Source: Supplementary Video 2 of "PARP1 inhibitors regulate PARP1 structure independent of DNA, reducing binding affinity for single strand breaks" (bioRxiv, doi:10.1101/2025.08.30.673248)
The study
The authors use atomic force microscopy (AFM) to image single molecules of the purified human DNA-repair proteins PARP1 and PARP2, without DNA, with or without compounds that bind the catalytic site: NAD, its non-hydrolysable analogue BAD, and the inhibitors veliparib, olaparib and talazoparib.

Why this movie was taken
High-speed AFM adds time resolution to still images. The text cites Videos 2 and 3 together for PARP1 treated with NAD, BAD or veliparib; which compound is in this file is not stated. Proteins lie on mica in liquid; there are no cells and no fluorescent label. Colour is height above the mica (dark = low, white = high; bar -0.5 to 2.5, presumably nm). Single panel, about 250 nm wide; scale bar 50 nm. Lines are scanned at about 300 per second, 256 per image, so roughly 0.85 s per frame. The printed clock reads 0.00 s in the first frame and 64.00 s in the last; the file may join several clips, with the field changing and the clock restarting.

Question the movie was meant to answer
What outlines do individual treated PARP1 molecules have, and how much, if at all, do they change over time?

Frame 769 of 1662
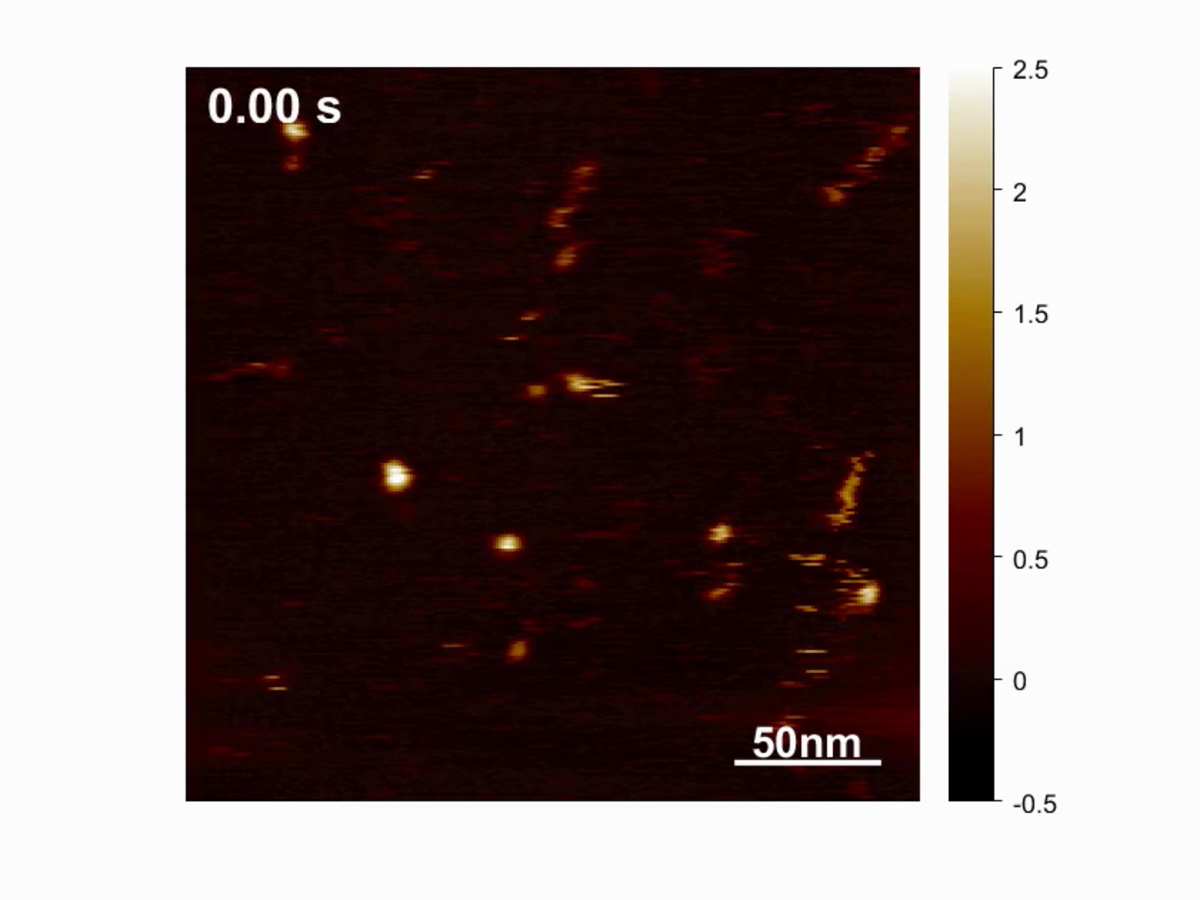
PARP1 is a DNA-break sensor built like beads on a string: three zinc-finger domains, a BRCT domain, a WGR domain and a catalytic region (helical domain plus ART fold) are joined by flexible linkers. Other work shows that a DNA break gathers these domains together and unfolds the autoinhibitory helical domain, opening the site where NAD is used to build poly(ADP-ribose). This clip is titled 2C, PARP1 treated with NAD, the natural substrate. With no DNA present, the folded helical domain lets NAD in only rarely (PMC5829251), so most pockets are probably empty, and the experiment asks whether the compound can still change how the domains are arranged.

At time zero the adsorbed PARP1 is mixed in form. A few molecules, or tightly packed parts of them, sit as compact globules about 10 nm wide and 2 nm or more high, including two near the centre-left. Elsewhere lower material forms broken chains roughly 25–35 nm long, or neighbouring spots that may be domains of one molecule joined by a linker too thin to resolve. Streaks confined to single scan lines beside some of them suggest segments, or whole proteins, moving faster than the tip can trace them. The smallest spots could be single domains or fragments. One frame cannot show which shapes persist.

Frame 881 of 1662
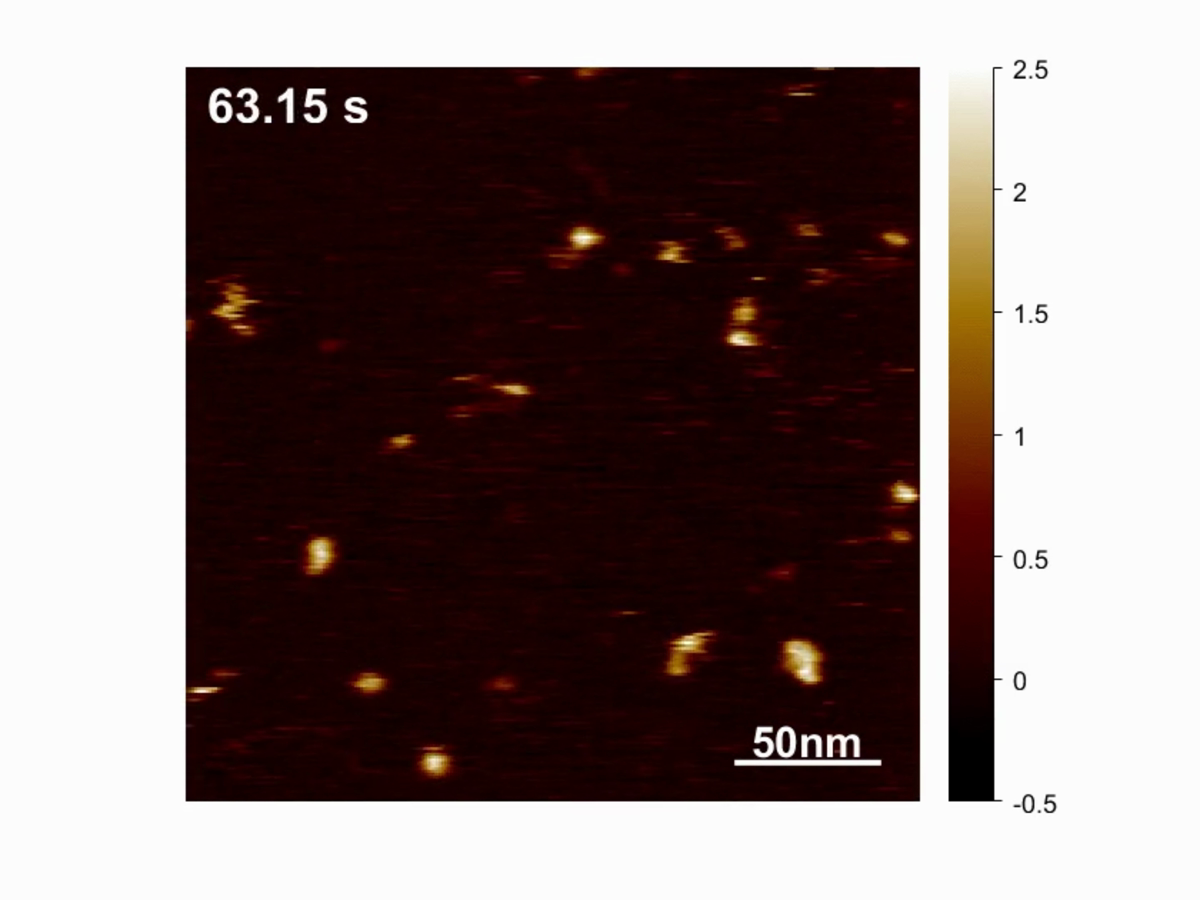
With NAD present, over about a minute some PARP1 molecules keep a compact form while neighbours change shape, move or meet other proteins. The left-centre globule stays compact nearly throughout, with a brief bend at 17 s and a short-lived side lobe at 49 s; its steady displacement follows the general drift. The second globule probably slides about 55 nm within 10 s, flickering between rod and compact shapes, and settles below the first.

Near the centre, another PARP1 apparently alternates between compact and extended or V-shaped forms before ending as low, separate spots. Such reversals suggest linked domains gathering and separating without DNA, rather than irreversible unfolding.

The lower-right molecule must be read differently. It is a single small globule until 34 s, but a second compact protein appears about 18 nm away at 36 s. The two join by 43 s into a chain nearly 30 nm long, then become bent, and finally form a thick oval, with about two and a half times the original volume. This is most likely two proteins associating, not one PARP1 opening.

The long chain on the right is last seen at 12 s, so it has probably desorbed or rearranged. Molecules become more numerous by the end. Tip force and mica contact may also drive motion, so NAD's effect remains unresolved.

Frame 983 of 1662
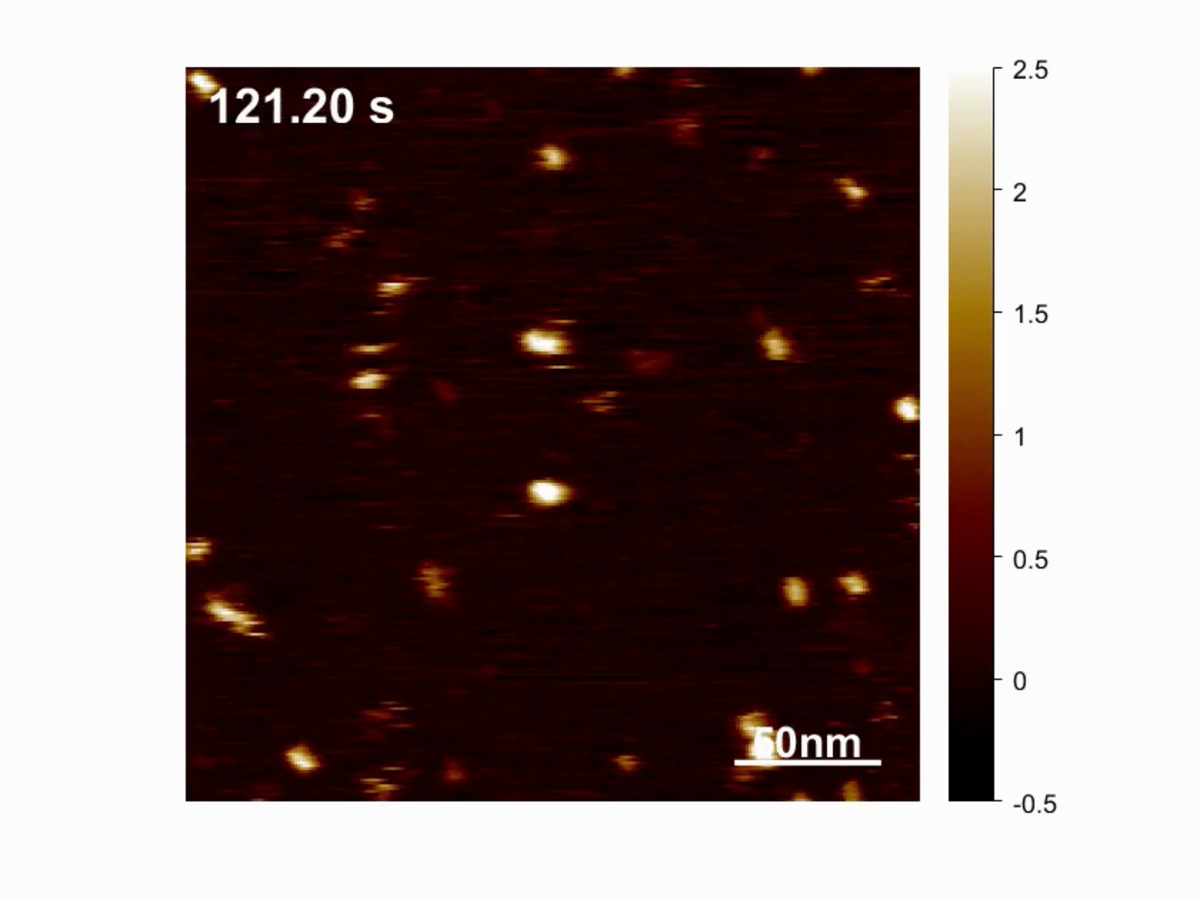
With NAD present, the left-centre PARP1 stays compact to about 77 s and then probably gains a partner. A low lobe appears beside it at 78 s and separates visibly, about 14 nm away, at 80 s; another protein moves in from the nearby field edge between 80 and 87 s. From 90 s the body is irregular and two-lobed, with about 1.7 times its earlier volume. Its parts sit about 17 nm apart at 114 s, and it ends as a chain roughly 20–25 nm long. One protein spreading its domains should not gain that much volume, so this is better read as association than as the compact PARP1 opening.

The lower-right pair never settles, passing through elongated, bent and lobed outlines while staying adsorbed. Its bent neighbour breaks into a scattered chain at 65 s, is compact about 44 nm away at 70 s, and is gone by 73 s, so a loosely held PARP1 may spread, slide and regather before leaving.

Near the centre, a branched molecule at 73 s gives way to a mostly compact body from 82 s. It breaks into low spots at 113 s and is oval again by 116 s, a possible opening and regathering, although neighbours come close enough to exchange.

A small globule near the right edge changes outline only briefly. Compact and open forms still coexist, with no clear population-wide shift. Trailing behind tall bodies at 116–118 s makes heights there unreliable.

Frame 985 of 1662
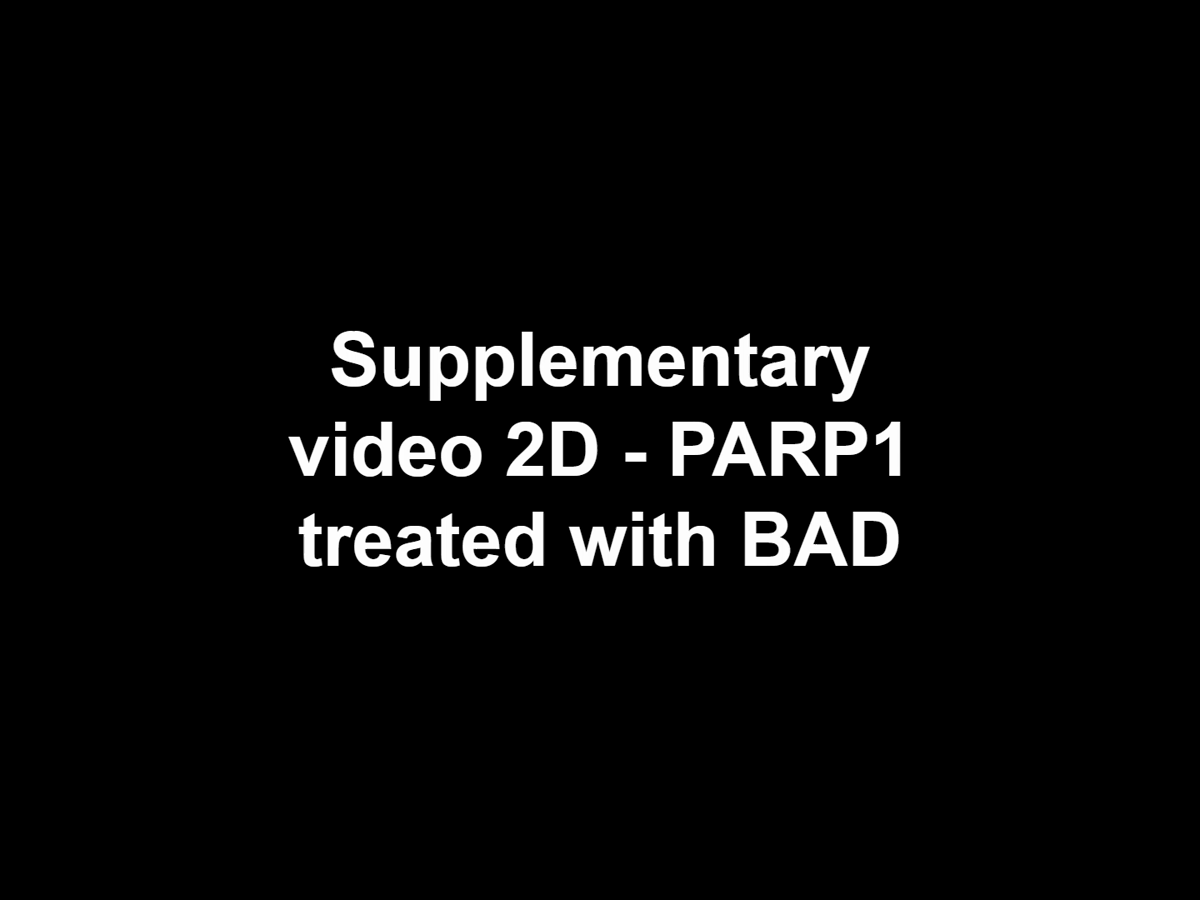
No PARP1 changes shape here: the NAD series that ended at 121 s gives way to a title card, and the next clip (2D) is labelled PARP1 treated with BAD. The molecules followed so far, both compact and open, cannot be carried across this break, and their changes belong to the NAD condition, not to BAD.

BAD resembles NAD but has a benzamide in place of nicotinamide and cannot be cleaved, so PARP1 can hold it without using it to build poly(ADP-ribose). Any shape specific to BAD would therefore point to occupancy of the pocket rather than to attached polymer. Occupancy is the weak point. In other work, calorimetry, melting and NMR found no binding of BAD to full-length PARP1 without DNA, because the folded helical domain blocks the site; on a DNA break, bound BAD loosens that domain further and strengthens PARP1's hold (PMC5829251). Here there is no DNA, so many or most pockets may be empty unless the conditions allow rare binding. The next clip can show whether compact outlines predominate or persist longer, although occupancy of each molecule cannot be seen.

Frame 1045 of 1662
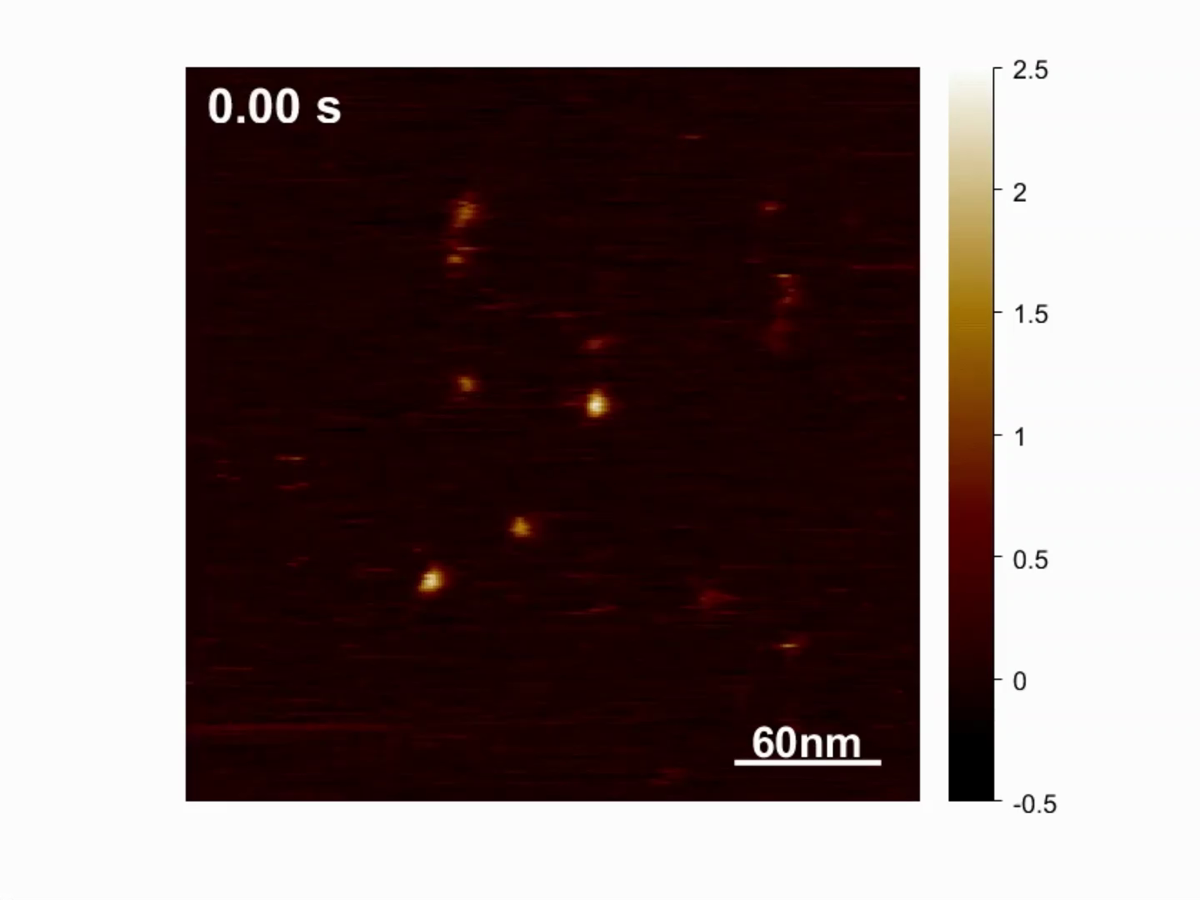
With BAD present, PARP1 again starts as a mixture of forms, so binding the pocket has not drawn every molecule into one compact shape. Two globules, one near the centre and one lower left, are about 10 nm wide and at least 2 nm high, as expected if most domains are packed together. Two smaller, lower spots nearby could be compact molecules, single domains of extended ones or fragments.

Other molecules look open. At upper left, two lobes about 20 nm apart may belong to one PARP1 with an unresolved linker. On the right, a low, broken chain spans roughly 30–35 nm, and its single-line streaks suggest segments moving during the scan. The faint spot about 25 nm above the central globule could be a tethered domain or a separate protein.

This is a new, sparser field, about 300 nm wide, so differences from the earlier clip cannot yet be credited to BAD. The test is whether these globules stay closed and the open molecules gather. Which molecules hold BAD is unknown.

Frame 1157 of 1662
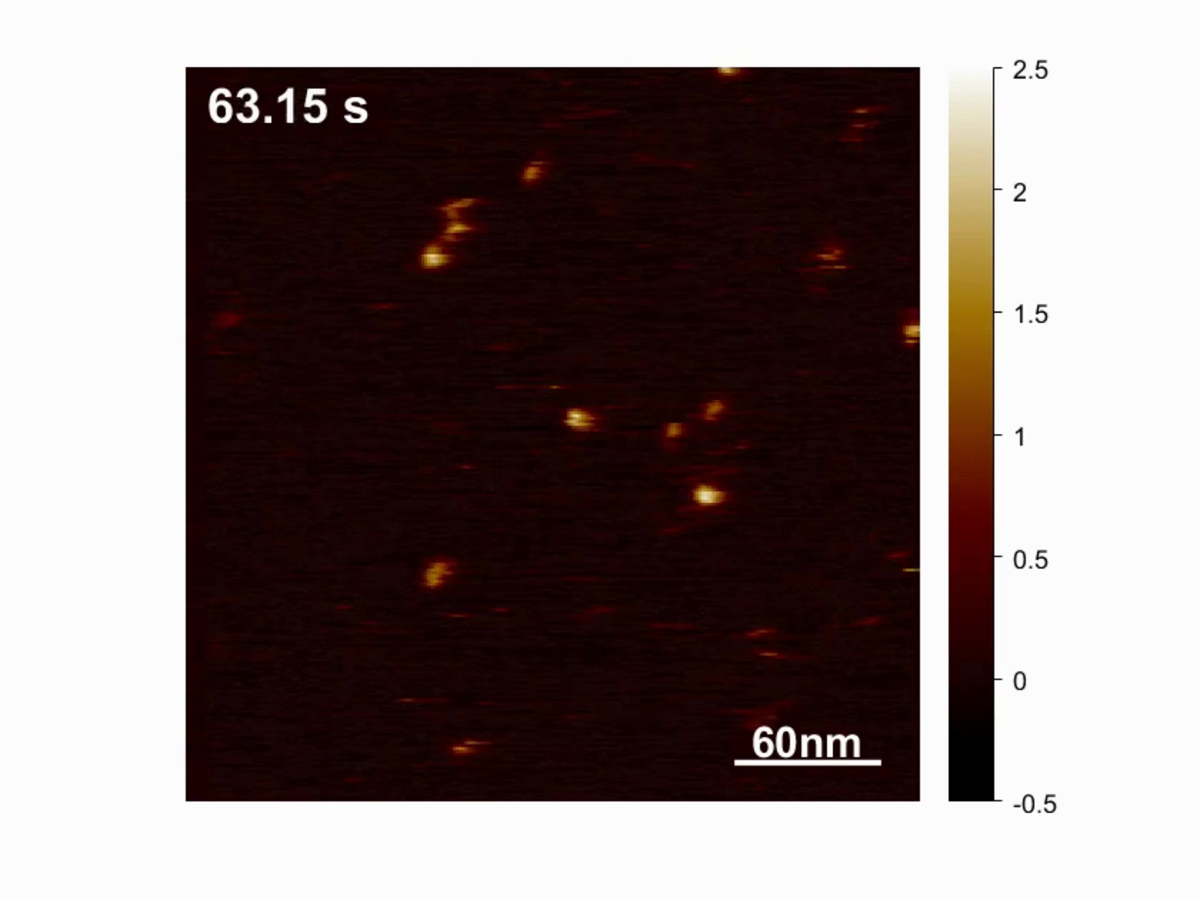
With BAD present, two PARP1 molecules hold a compact arrangement for most of a minute while their neighbours keep changing. The central globule stays about 10–12 nm wide and around 2 nm high with steady volume to 55 s; its slow displacement is drift. It then stretches to about 17 nm at 56 s and shows low fringes at 58–60 s, but is compact again by 63 s, so its hold loosens only briefly. The lower-left globule keeps pace with it, about 100 nm away, to 60 s. At 61–63 s it becomes a lower, irregular form that shifts by about 10 nm, probably the same PARP1 loosening as it moves.

Around them, low spots and broken chains appear and vanish within a few seconds, fitting mobile domains on flexible linkers plus proteins landing and leaving. The faint spot above the central globule is gone by 2 s, so a lasting tethered domain is unlikely. Similar low spots brush past at 19 and 31 s. At upper left and right, tall globules beside low spots at 63 s could be partly gathered molecules or neighbours.

BAD is thus compatible with long-lived compaction, but the NAD clip showed similar persistence, so causation remains open.

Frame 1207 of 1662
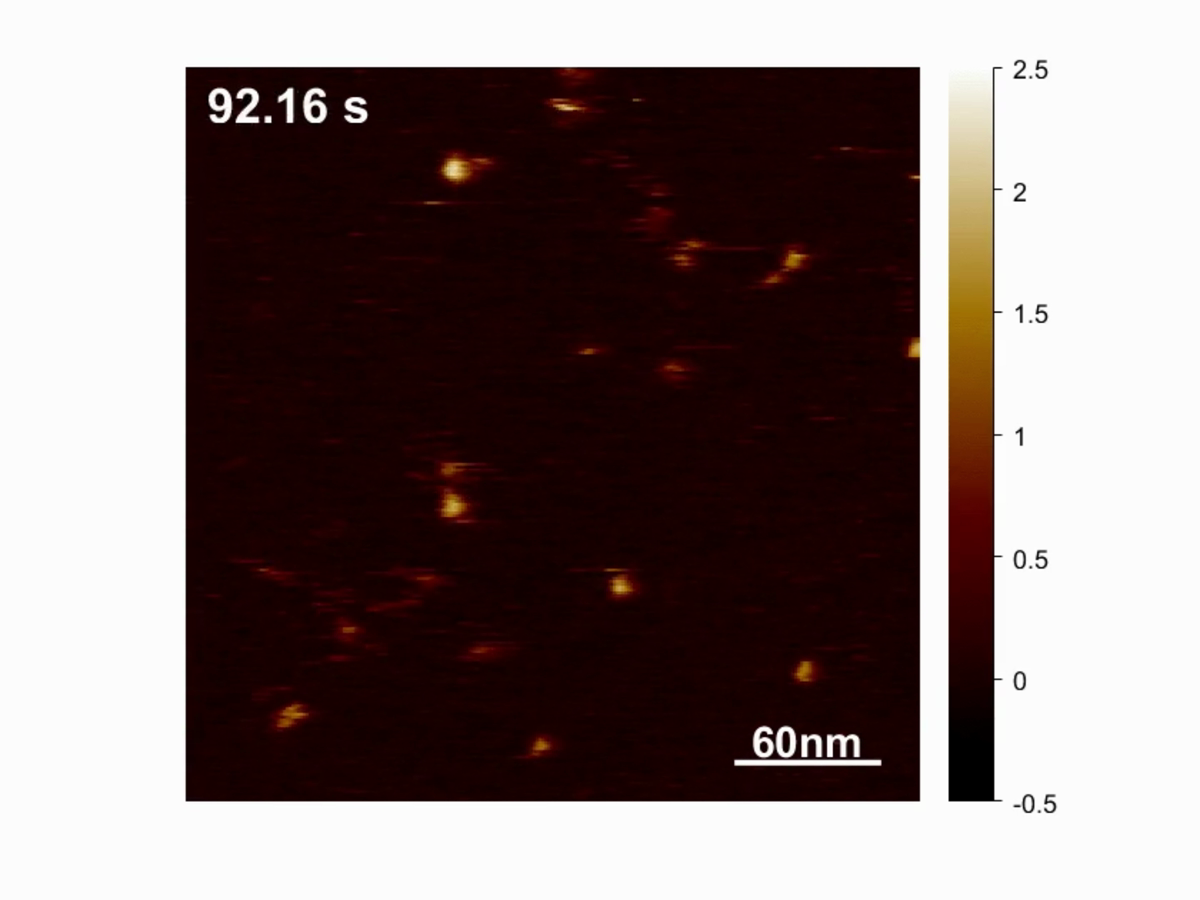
With BAD present, the compact state of PARP1 again proves long-lived but not permanent. The central globule, in place since the start, hops about 23 nm at 67 s and wanders further, mostly compact. It is drawn into a low chain at 77 s, compact at 78 s, tailed at 82 s and two-lobed at 84 s. At 85 s a broken trail about 70 nm long leads away from it, and at 87 s a compact globule stands at the trail's far end while the old site is empty. The same PARP1 has probably slid there, loosening before it moved and regathering afterwards.

The lower-left PARP1 stays ragged or two-lobed at 67–72 s; by 73 s a compact globule about 30 nm nearer the centre is probably the same molecule. It stays mostly compact to 84 s, is almost lost at 85 s, scattered at 87 s, and compact with a small satellite at 92 s, so it may loosen and regather.

At upper left, the chain and tall lobe merge by 67–68 s but stand about 45 nm apart at 70 s, favouring two proteins that met over linked domains. From 78 s a body there goes from tailed to open to compact.

Opening and closing within a few seconds fits flexible linkers, with loss of surface grip and tip force possible contributors. BAD clearly does not lock every PARP1 closed, though occupancy remains unknown.

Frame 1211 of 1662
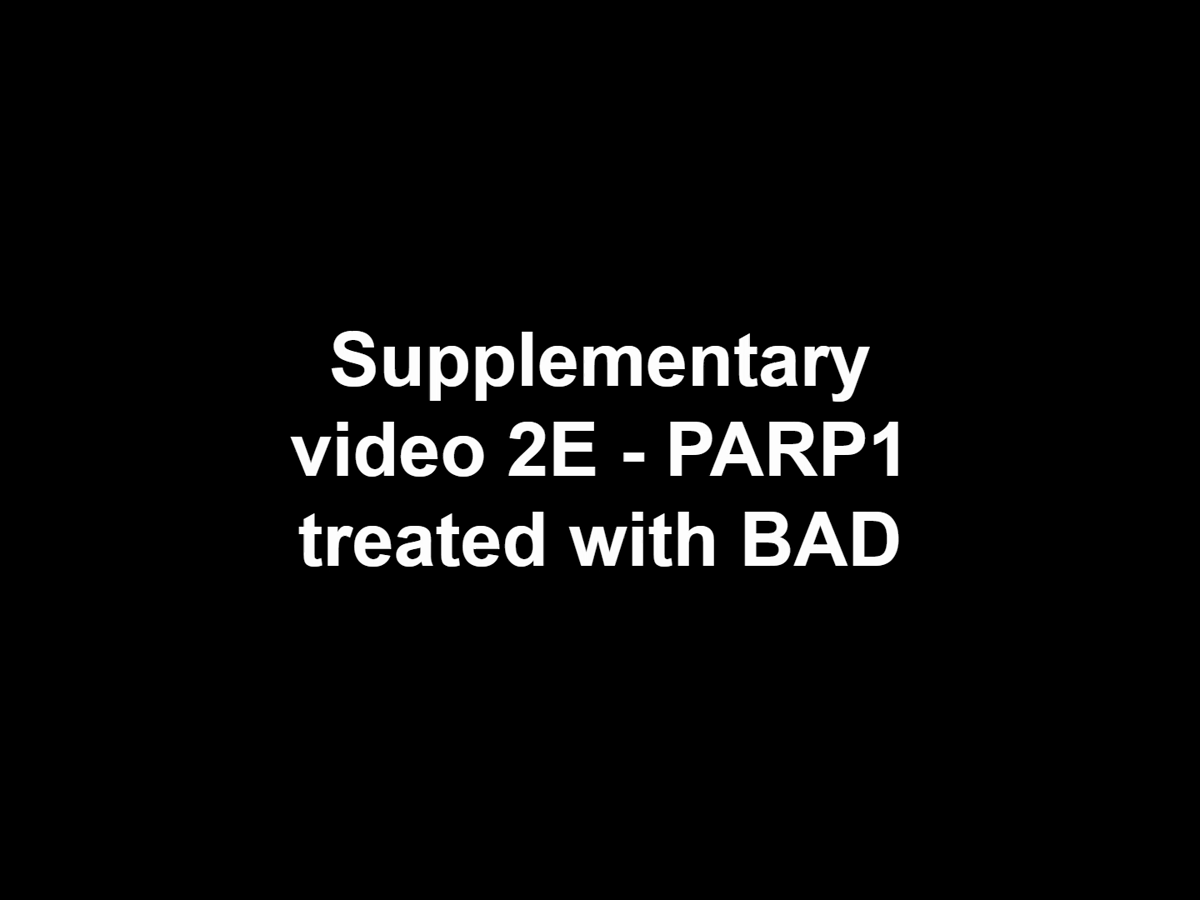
No PARP1 changes shape here: the first BAD clip ends at 92 s with compact and open molecules still side by side, and a title card introduces 2E, again PARP1 treated with BAD. No molecule can be followed across the break, so the fate of the globule that loosened and regathered is unknown.

A second recording with the same compound is useful because a few molecules in one field say little about a population. If compact PARP1 again lasts for a minute or more and then loosens, that pattern would look like a property of the protein under these conditions rather than of one patch of mica. If nearly all molecules stay closed, the openings in 2D may have come from unoccupied pockets, tip force or local surface contact. Either way, crediting BAD needs a comparison with untreated PARP1. In separate untreated recordings of this study, some molecules also stay single-lobed for tens of seconds while others are two-lobed or extended, so finding compact molecules is not enough; their proportion or lifetime would have to change.

